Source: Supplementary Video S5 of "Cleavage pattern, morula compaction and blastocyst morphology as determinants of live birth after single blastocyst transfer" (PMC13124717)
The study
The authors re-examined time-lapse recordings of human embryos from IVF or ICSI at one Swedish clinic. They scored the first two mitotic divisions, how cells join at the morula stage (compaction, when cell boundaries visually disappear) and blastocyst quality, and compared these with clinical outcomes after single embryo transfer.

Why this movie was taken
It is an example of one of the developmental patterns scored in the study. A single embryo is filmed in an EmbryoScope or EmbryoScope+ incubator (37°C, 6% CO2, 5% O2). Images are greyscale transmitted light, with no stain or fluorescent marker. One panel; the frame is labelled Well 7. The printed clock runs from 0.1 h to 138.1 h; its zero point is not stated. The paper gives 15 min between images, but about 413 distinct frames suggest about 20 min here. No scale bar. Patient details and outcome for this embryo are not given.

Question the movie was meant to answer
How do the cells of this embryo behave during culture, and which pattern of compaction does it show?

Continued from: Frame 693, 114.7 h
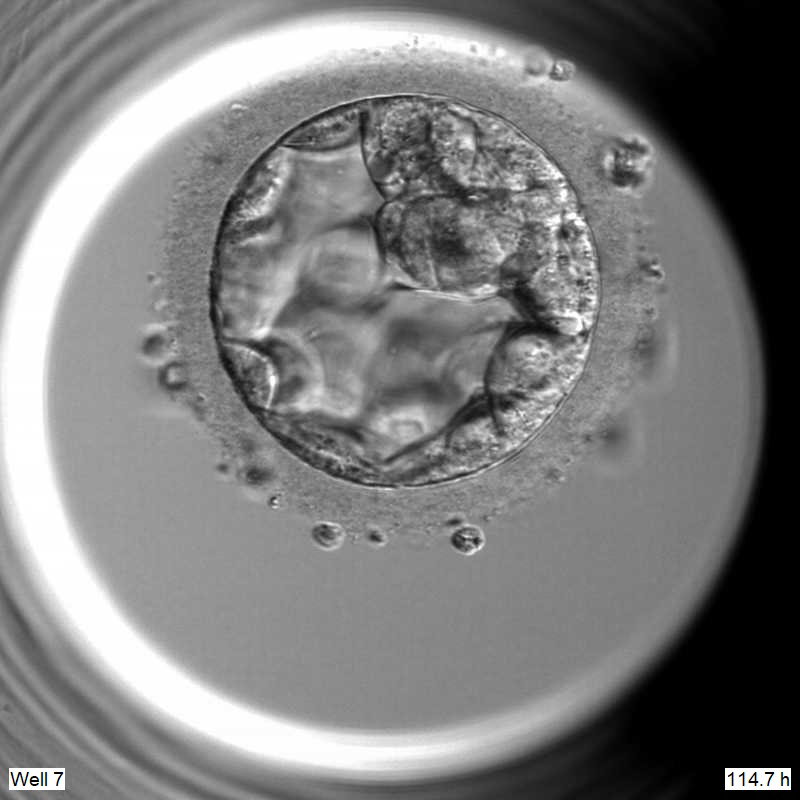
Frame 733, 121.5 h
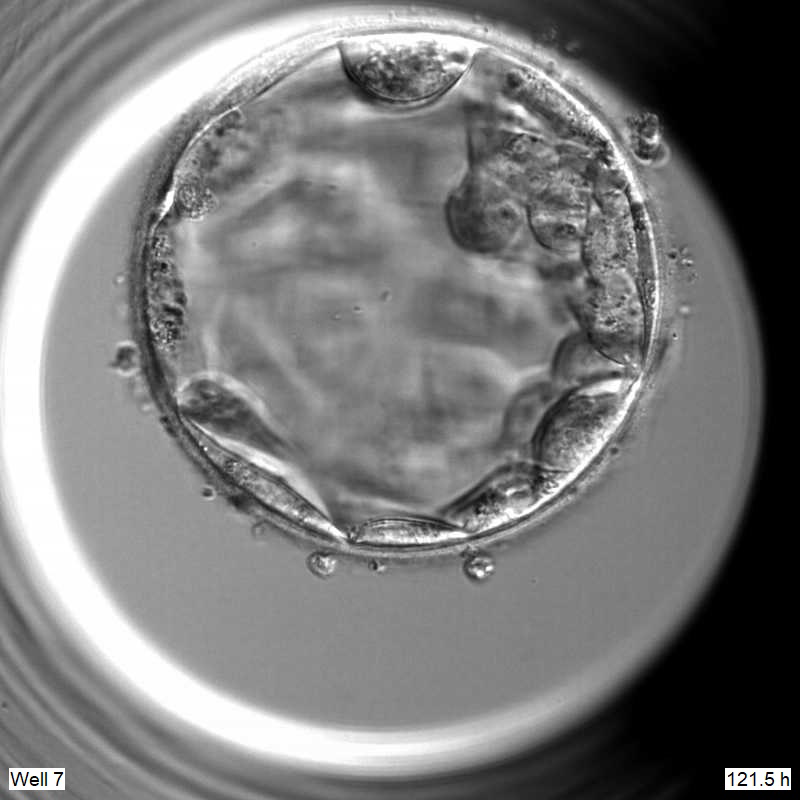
The embryo has become an expanded blastocyst. Its outer epithelium probably keeps drawing in fluid while its junctions hold, and I see no collapse. The embryo widens by about 30%, roughly doubling its volume if near-spherical. Growth is slower until 116.8 h, then faster and fairly steady. The zona stretches to a thin rim, but no cells protrude through it, so hatching has not begun.

Pressure and the larger surface flatten much of the trophectoderm into thin stretches. Far from the clump, one granular wall cell at 117.1 h appears as two rounded cells at 117.4 h, which later flatten into the wall; this is probably a trophectoderm division. Several large cells still bulge inward, including a granular dome near the clump.

The inner cell mass and opposite wall seem to be linked by a cytoplasmic string. At 118.5 h a cell of the clump is drawn to a point with a cluster of small beads at its tip. At 118.8 h a fine thread runs from this tip toward the opposite trophectoderm with the beads farther along it; it is still visible at 119.2 h and fades by 119.5 h. In human blastocysts, such strings join the two cell groups and carry vesicle-like bodies (PMC10366360), though a strand merely stretched as the cavity widened would look similar. The clump is then drawn along the wall, leaving a rounded cell projecting into the cavity. Its readable outlines suggest few, loosely packed cells.

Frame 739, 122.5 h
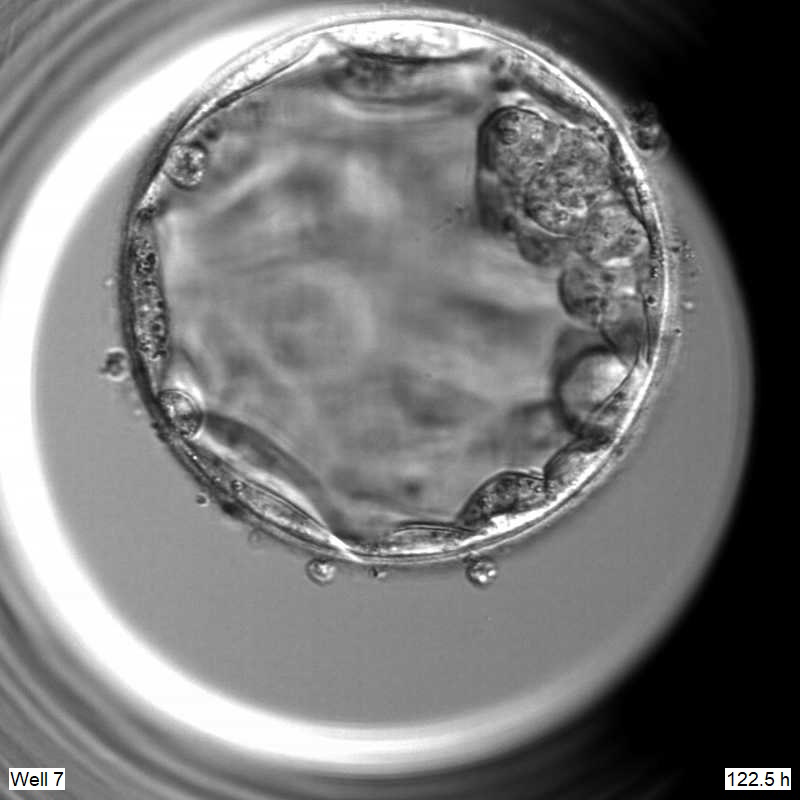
The blastocyst keeps expanding, so its trophectoderm is probably still drawing in fluid behind sealed junctions. In one hour the embryo widens by about 4–5%, roughly 12–15% in volume if near-spherical, with no collapse or hatching. The stretch reaches individual wall cells: the granular dome near the clump and a large bulging cell on its other side keep their shape to 121.8 h, then flatten by 122.2 h. A focus shift may add to this.

The probable inner cell mass rounds up. At 121.8 h a thin, drawn-out edge still runs from it toward the wall, with a small round body at its side. By 122.2 h both are gone and the clump has a smooth, rounded face, perhaps because an attachment let go and cell adhesion pulled the group together. Its cells stay separately outlined, supporting loose packing.

Two small, round bodies sit along the wall opposite the clump; they may be fragments or rounded cells. A clear, domed profile near the clump at 122.5 h could be a cell or fluid-filled bleb.

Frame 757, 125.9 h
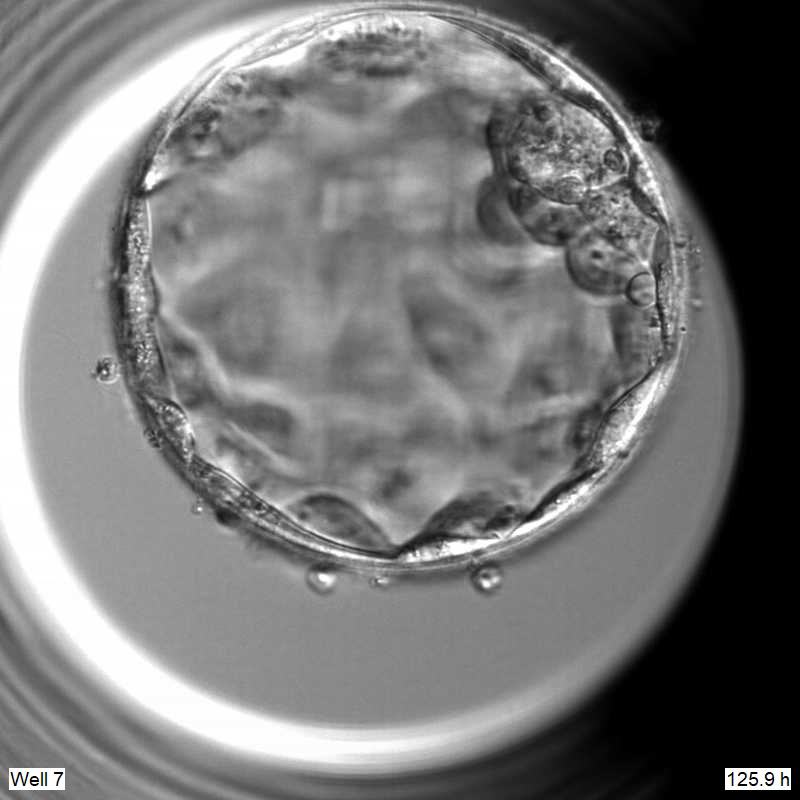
The blastocyst keeps expanding, but more slowly and not quite steadily. Its width dips by about 1–2% around 123.3 h, then recovers to finish roughly 3–5% wider than 3.4 h before, against a similar gain in the single hour before. No breach of the zona shows. The dip is small enough for focus to contribute, but a brief contraction or leak would fit, with the trophectoderm soon pumping the fluid back. Rising resistance from the stretched wall and zona could also slow growth.

The larger part of the probable inner cell mass gathers into a rounder ball. Its internal borders blur between 123.7 and 124.8 h, which suggests tighter adhesion, though focus contributes. A few cells toward one end and the cavity side keep separate outlines, so the earlier loose packing now fits only part of the clump. A clear, round body, probably a bleb or vacuole, sits on this looser end by 125.5 h and lies between it and the wall at 125.9 h.

The clear dome near the clump fades by 123.7 h, and the two round bodies on the opposite wall lose their rounded profiles, consistent with flattening cells or a focus change. Broad, faint outlines across the cavity probably show trophectoderm cells face-on, so the wall may contain more cells than its edge suggested. Some still bulge inward.

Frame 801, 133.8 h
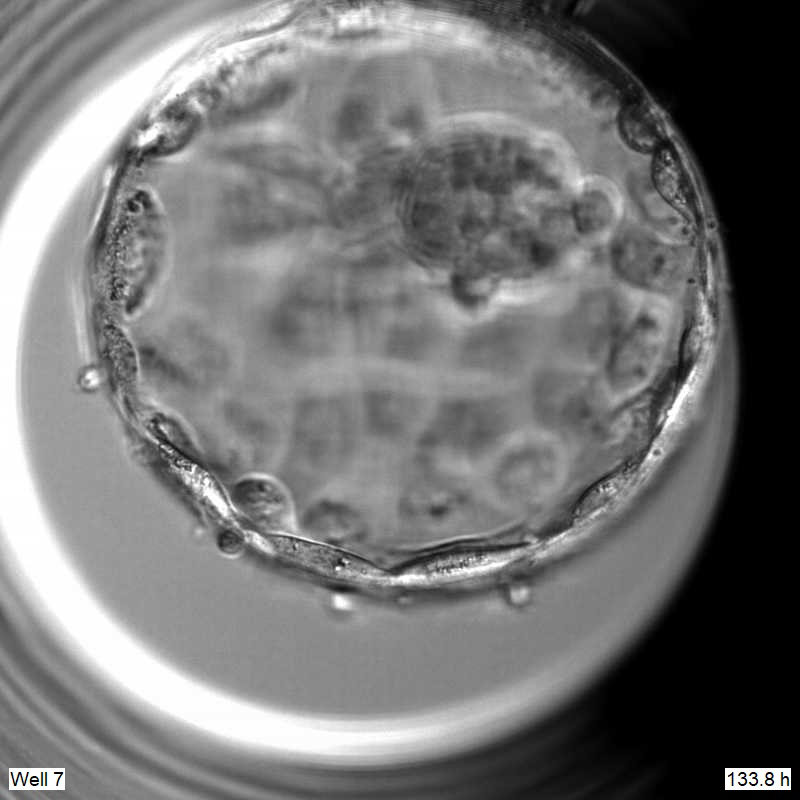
The blastocyst keeps enlarging, so its trophectoderm probably still pumps fluid into a sealed cavity. It widens by about 10% in 7.9 h, roughly a third in volume if near-spherical, at a pace close to the previous interval. Growth is broken by two small, quick contractions of about 2% in width, near 127.3 and 129.4 h, each made up within about an hour and a half. A brief actomyosin contraction or a short leak at the junctions could cause them; neither empties the cavity. No cells protrude where the zona is visible; its top edge is cropped.

The probable inner cell mass draws into one rounded, granular clump. Most internal borders have blurred by 127.3 h, supporting tighter adhesion, although later defocus hides detail. Small rounded bodies still project at 133.8 h, perhaps loosely attached cells or blebs. From about 128 h the clump separates from the wall profile and appears nearer the centre. Beads on the zona barely turn, arguing against whole-embryo rolling; the clump probably remains attached out of focus, or shifted along the wall.

More trophectoderm outlines appear face-on, suggesting a wall of many cells. Division probably adds to them: on the wall opposite the clump, one domed cell at 130.9 h becomes two adjacent rounded cells by 131.2 h, which stay separate. Other rounded cells along the wall could be in mitosis.

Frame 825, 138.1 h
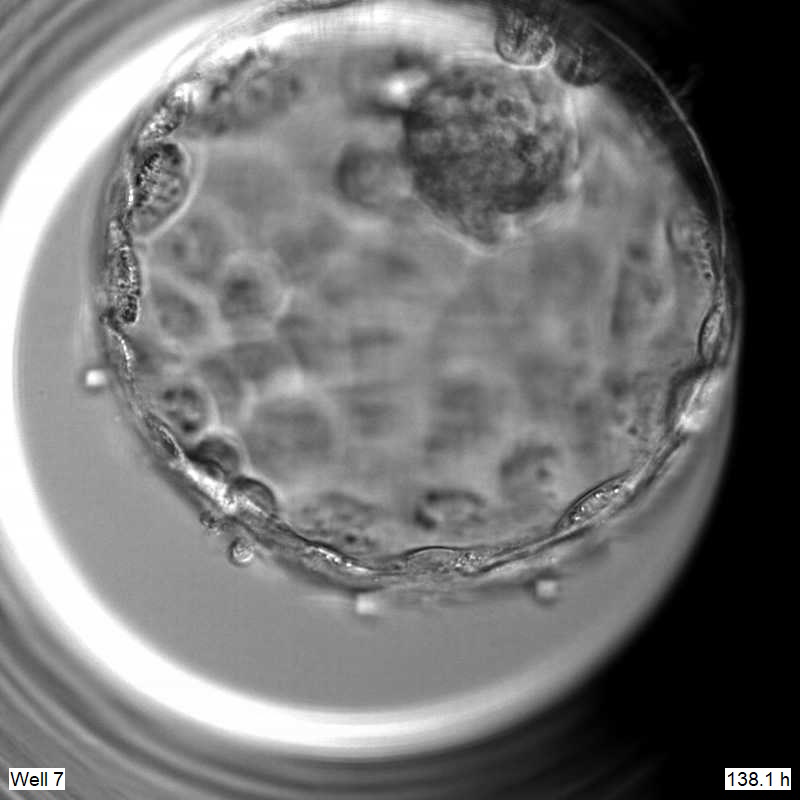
The blastocyst's growth has nearly levelled off, and it contracts once. Between about 134.2 and 134.8 h its width drops by about 4%, roughly 12% in volume if near-spherical, and beads on the zona draw closer together. By 135.9 h it has regained its size, and over the whole 4.3 h it is only about 1% wider. The epithelium therefore lost some fluid or was squeezed briefly, then probably pumped it back. This is a small contraction rather than a full collapse, and no hatching is visible.

The trophectoderm probably keeps dividing. One long granular wall cell at 134.8 h appears as two rounded cells parted by a deep cleft at 135.2 h, and both remain afterwards, so a division is likely. From 136.6 h a mosaic of smaller cells shows beside it. Near the clump, two bulging wall cells give way to a thin stretch by 135.2 h, consistent with flattening or displacement.

The probable inner cell mass becomes a rounder, granular ball and moves toward the wall, supporting continued attachment. Its earlier projections disappear, probably through incorporation or focus change, while a rounded cell or bleb shows alongside.

The recording ends with a late, expanded blastocyst, formed after an incomplete compaction whose outlying lobes were probably drawn back in.

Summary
The embryo divides a fixed egg volume into cells, joins them by adhesion and cortical tension, and then builds a sealed epithelium that probably pumps fluid inward. A probable second polar body appeared between 2.7 and 6.0 h, and two pronuclei were clear by 14.7 h. They were gone by 32.9 h. The zygote cleaved by 35.7 h and shed fragments within the next hour. The embryo had four cells by 49.3 h and roughly eight by about 70–72 h.

Neighbours flattened together at 80.7–86.3 h, came apart from 86.7 h, probably while dividing, and joined again by 94–95 h. At 98–101 h a polar lobe and some flank cells stood outside the main mass. Fluid clefts opened from about 102.4 h, had mostly closed by 105.0 h and re-formed into one cavity by 112.4 h, while both outlying parts were drawn into the outline. The blastocyst then enlarged strongly, stretching its trophectoderm and thinning the zona, with probable trophectoderm divisions and a brief thread between the clump and the opposite wall. The probable inner cell mass went from a loose clump at 121.5 h to a rounded ball at 138.1 h. Late growth was slow and interrupted by small contractions, the largest near 134.8 h, without visible hatching.

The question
The embryo most likely shows incomplete, reversible compaction: its blastomeres joined, loosened and rejoined, and cells at two places then stood outside the main mass before the blastocyst formed. The strongest evidence comes at 98.0–100.7 h, when sharp borders set off the vacuolated polar lobe and the flank cells. Both had nearly merged at 95.0 h, which resembles extrusion more than exclusion from the start. In one published scheme, however, excluded or extruded cells stay out of the blastocyst (PMC9883889). Here the flank cells flatten into the wall, and the vacuoles can be followed from the lobe into the outline and beside the clump, so both probably rejoined. Whether the study scored this as partial compaction, or as loosening followed by full compaction, cannot be confirmed here. Overlap prevents a cell count.

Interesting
1. The delay sits mainly in the zygote. Pronuclei lasted roughly 18–21 h and cleavage came about eight hours later than the usual 27 h, yet the next cycles ran within the usual range (PMC4074839). First fluid came near the usual time (about 100 h there), so the embryo may have caught up. Slow DNA replication or late CDK1 activation could explain the delay. I am fairly sure of the intervals, less of the lateness, because the clock's zero is not stated, and unsure of the cause. Replication labelling and CDK1 activity assays in donated research zygotes would test it.

2. Compaction reversed before it succeeded. Rounding for mitosis could have loosened contacts, or adhesion may have been weak. I am fairly confident of the loosening, and one cell seemed to split as it began; I am less sure of its cause. Live DNA and membrane imaging in three dimensions could show whether the loosened cells were dividing and trace the outlying lobes; E-cadherin and myosin imaging could test adhesion and tension.

3. The probable inner cell mass gathered late, so its apparent quality may depend on when it is scored. Stronger adhesion, division or cell sorting could contribute. I am moderately sure, because focus changed. Focal stacks with lineage markers (NANOG, GATA6, SOX17) in research embryos fixed at matched stages would help.

